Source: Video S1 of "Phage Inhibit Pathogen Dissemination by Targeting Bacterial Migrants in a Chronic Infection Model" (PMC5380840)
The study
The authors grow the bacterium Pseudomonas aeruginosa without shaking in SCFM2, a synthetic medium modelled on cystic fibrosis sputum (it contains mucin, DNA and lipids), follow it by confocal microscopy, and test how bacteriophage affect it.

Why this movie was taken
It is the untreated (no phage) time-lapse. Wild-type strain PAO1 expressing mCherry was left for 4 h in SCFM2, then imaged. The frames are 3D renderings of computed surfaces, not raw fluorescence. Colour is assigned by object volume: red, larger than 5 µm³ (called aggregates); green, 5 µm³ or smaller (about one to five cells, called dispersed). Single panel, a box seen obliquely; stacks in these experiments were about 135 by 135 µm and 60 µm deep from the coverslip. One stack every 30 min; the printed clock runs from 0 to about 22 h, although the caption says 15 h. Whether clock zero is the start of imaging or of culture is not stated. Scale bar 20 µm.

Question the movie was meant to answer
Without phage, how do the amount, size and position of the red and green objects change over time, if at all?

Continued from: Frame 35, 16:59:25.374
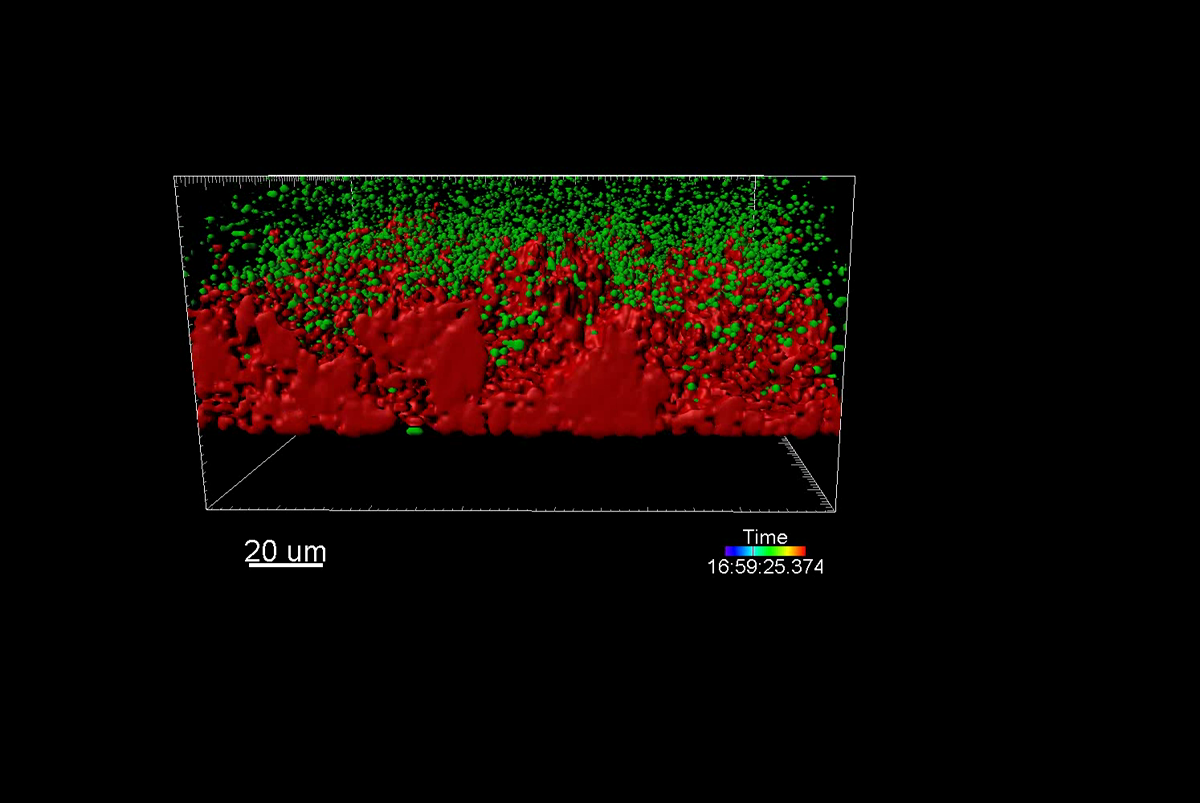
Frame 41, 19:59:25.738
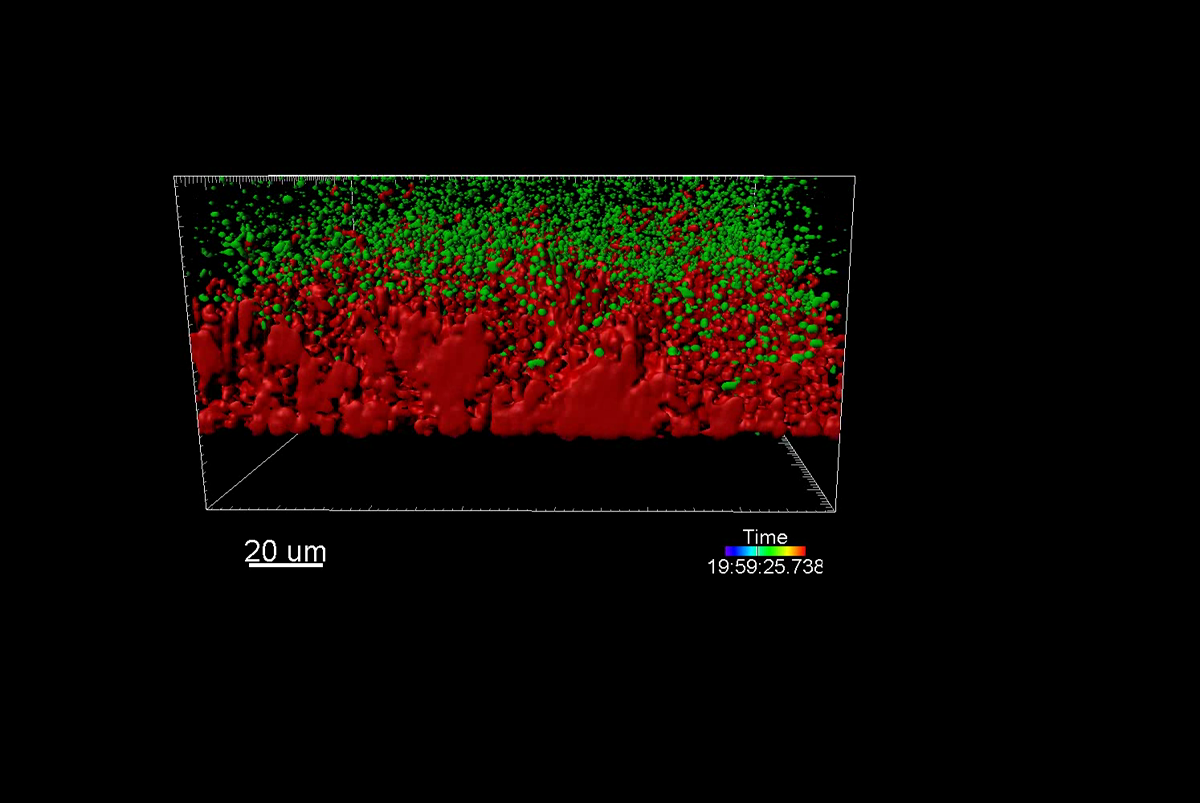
The aggregate layer stays anchored but becomes less consolidated, so the population is now remodelling and its largest masses are still shrinking. The same mounds can be followed on their base. From about 17:30 to 18:00 those on one flank separate into narrower columns and small clusters with gaps between them, and the larger central mound keeps its broad foot but loses part of its merged upper face. Across all the mounds that merged face falls by about a third, while the total visible area of aggregates barely changes, so small aggregates are replacing parts of the large ones. The tall columns behind fluctuate, then look lower and more broken by 19:59. The dense dispersed population above persists, fluctuating without a clear sustained increase.

Local loss of cells or weakening cohesion could loosen the mounds. That is a guess, since no cell is seen leaving, and the lack of a clear rise in dispersed cells in this interval gives no new support for net shedding. Because the near face slices the mounds, a small sideways shift could also open gaps. So could dimmer mCherry, whose maturation needs oxygen. Small aggregates scattered among the upper dispersed cells at 19:59 may be new clusters, but one stack cannot establish that.

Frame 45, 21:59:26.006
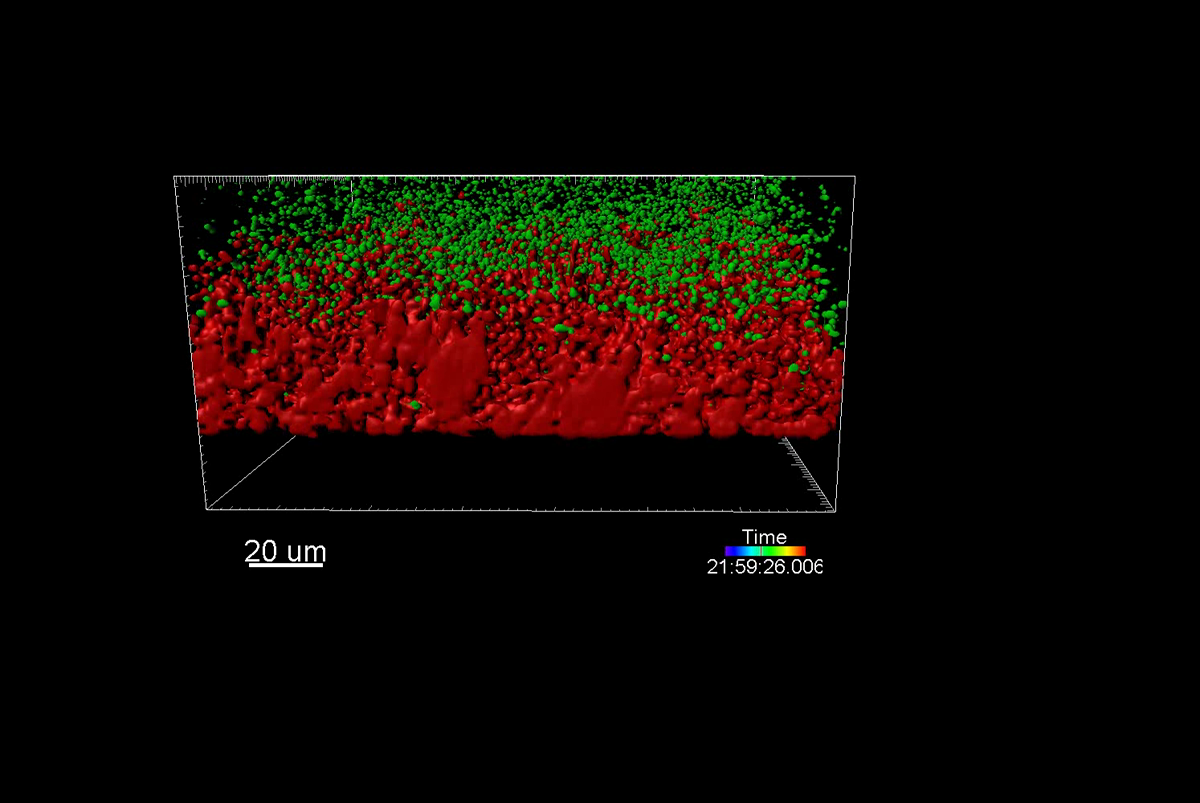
The population is filling in with small aggregates while its large mounds go on shrinking slowly. The two largest central mounds keep their places and rough heights, but their surfaces are more broken and the merged near face is about a fifth smaller than at 19:59. On the flank that had loosened, columns narrow or disappear and small aggregates pack the gaps by 21:59. Dispersed cells become somewhat scarcer within the layer, and small aggregates reach somewhat higher at its edge. Dispersed cells are probably dividing into, or being captured by, clusters, although cells that merely touch a neighbour are also reclassified as aggregate.

Total aggregate area rises slightly, so the aggregated population is being redistributed from large masses to small ones with little net loss in view. The small aggregates among the upper dispersed cells change position between stacks, so they are probably mobile or brief contacts, not established new clusters.

Without phage, the movie ends with a crowded, anchored aggregate layer beneath persistent, dense dispersed cells. The retreat of the large mounds since about 15:30 suggests that growth no longer keeps pace with loss or loosening, probably because resources run short, though dimming of mCherry deep in the layer could exaggerate it.

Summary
*P. aeruginosa* in this sputum-like gel passes from scattered, shifting clusters to a crowded, anchored aggregate layer beneath dense dispersed cells. Until about 5:29, small aggregates and dispersed cells share a loose layer, and few clusters can be followed between stacks. By 5:59 larger, joined masses appear, and to about 10:29 they thicken into a connected network. Division with daughters held together probably drives this, helped by merging and capture of dispersed cells. In other work PAO1 packs side by side in this medium through crowding by mucin and DNA, even without Pel and Psl (PMC8406328), so polymers may do much of the holding.

At 10:59 and 11:28 the population looks abruptly rearranged, perhaps partly because the field shifted. Dispersed cells then stay abundant above the aggregates, while anchored clusters fuse into broad mounds by about 13:59. After about 15:30 the mounds retreat and break up while small aggregates fill the gaps, and the dispersed layer above becomes denser, mostly by 17:00. Resource limitation with shedding would fit, but no cell is seen leaving.

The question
The movie answers partly. Without phage, aggregates increase overall, unevenly, from sparse clusters a few micrometres across (0:00) to joined masses (5:59), a dense layer (10:59) and mounds tens of micrometres wide (13:59). The largest masses then shrink: their merged near face falls by about 60% from 15:29 to 21:59, while the total visible aggregate area changes little, so small aggregates replace large ones. Aggregates remain concentrated low in the volume, probably on the coverslip. Dispersed cells fluctuate early, surge between 10:29 and 11:28, lie mainly above the aggregates thereafter and increase by roughly a third or more from 13:59 to 16:59; they are never eliminated.

The direction is clear, but true amounts are not: these are areas of overlapping surfaces, touching cells count as one aggregate, and size labels are wrong at 14:58. The vertical jumps of 7 to 8 µm at 5:59 and 6:28 are probably focus drift, as the phage-treated companion shows similar jumps on the same clock. One untreated run cannot measure what phage changes.

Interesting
1. Dispersed cells persist above anchored aggregates from 10:59, and become denser as the mounds retreat. They may be swimming toward oxygen or shed from below; PAO1 aggregates disperse on starvation in other work (PMC2677461). The layering is fairly certain, its cause is not, and poorer separation of cells deep in the layer could exaggerate it. Oxygen profiling, a non-motile mutant and photoconverting the lower cells would separate these causes.

2. Most clusters change from transient to trackable around 6 h, though one low aggregate holds its place from about 4:29. Crowding, polymer packing or attachment may immobilise them. I am moderately sure of the change, since half-hour stacks miss fast motion. Faster imaging, bead tracking, altered polymer content and attachment mutants would test it; a two-colour inoculum would show whether the clusters are clonal. In liquid culture, both collisions and clonal growth contribute (PMC10382557).

3. After 15:30, large mounds give way to small aggregates at nearly constant total area. Loosening and shedding, slower growth, or dimming of mCherry could each contribute. The retreat is clear in the visible near face; its cause is a guess. A growth-rate reporter, photoconverted cells and added oxygen or nutrients would distinguish these, with an oxygen-independent stain checking for dim mCherry.

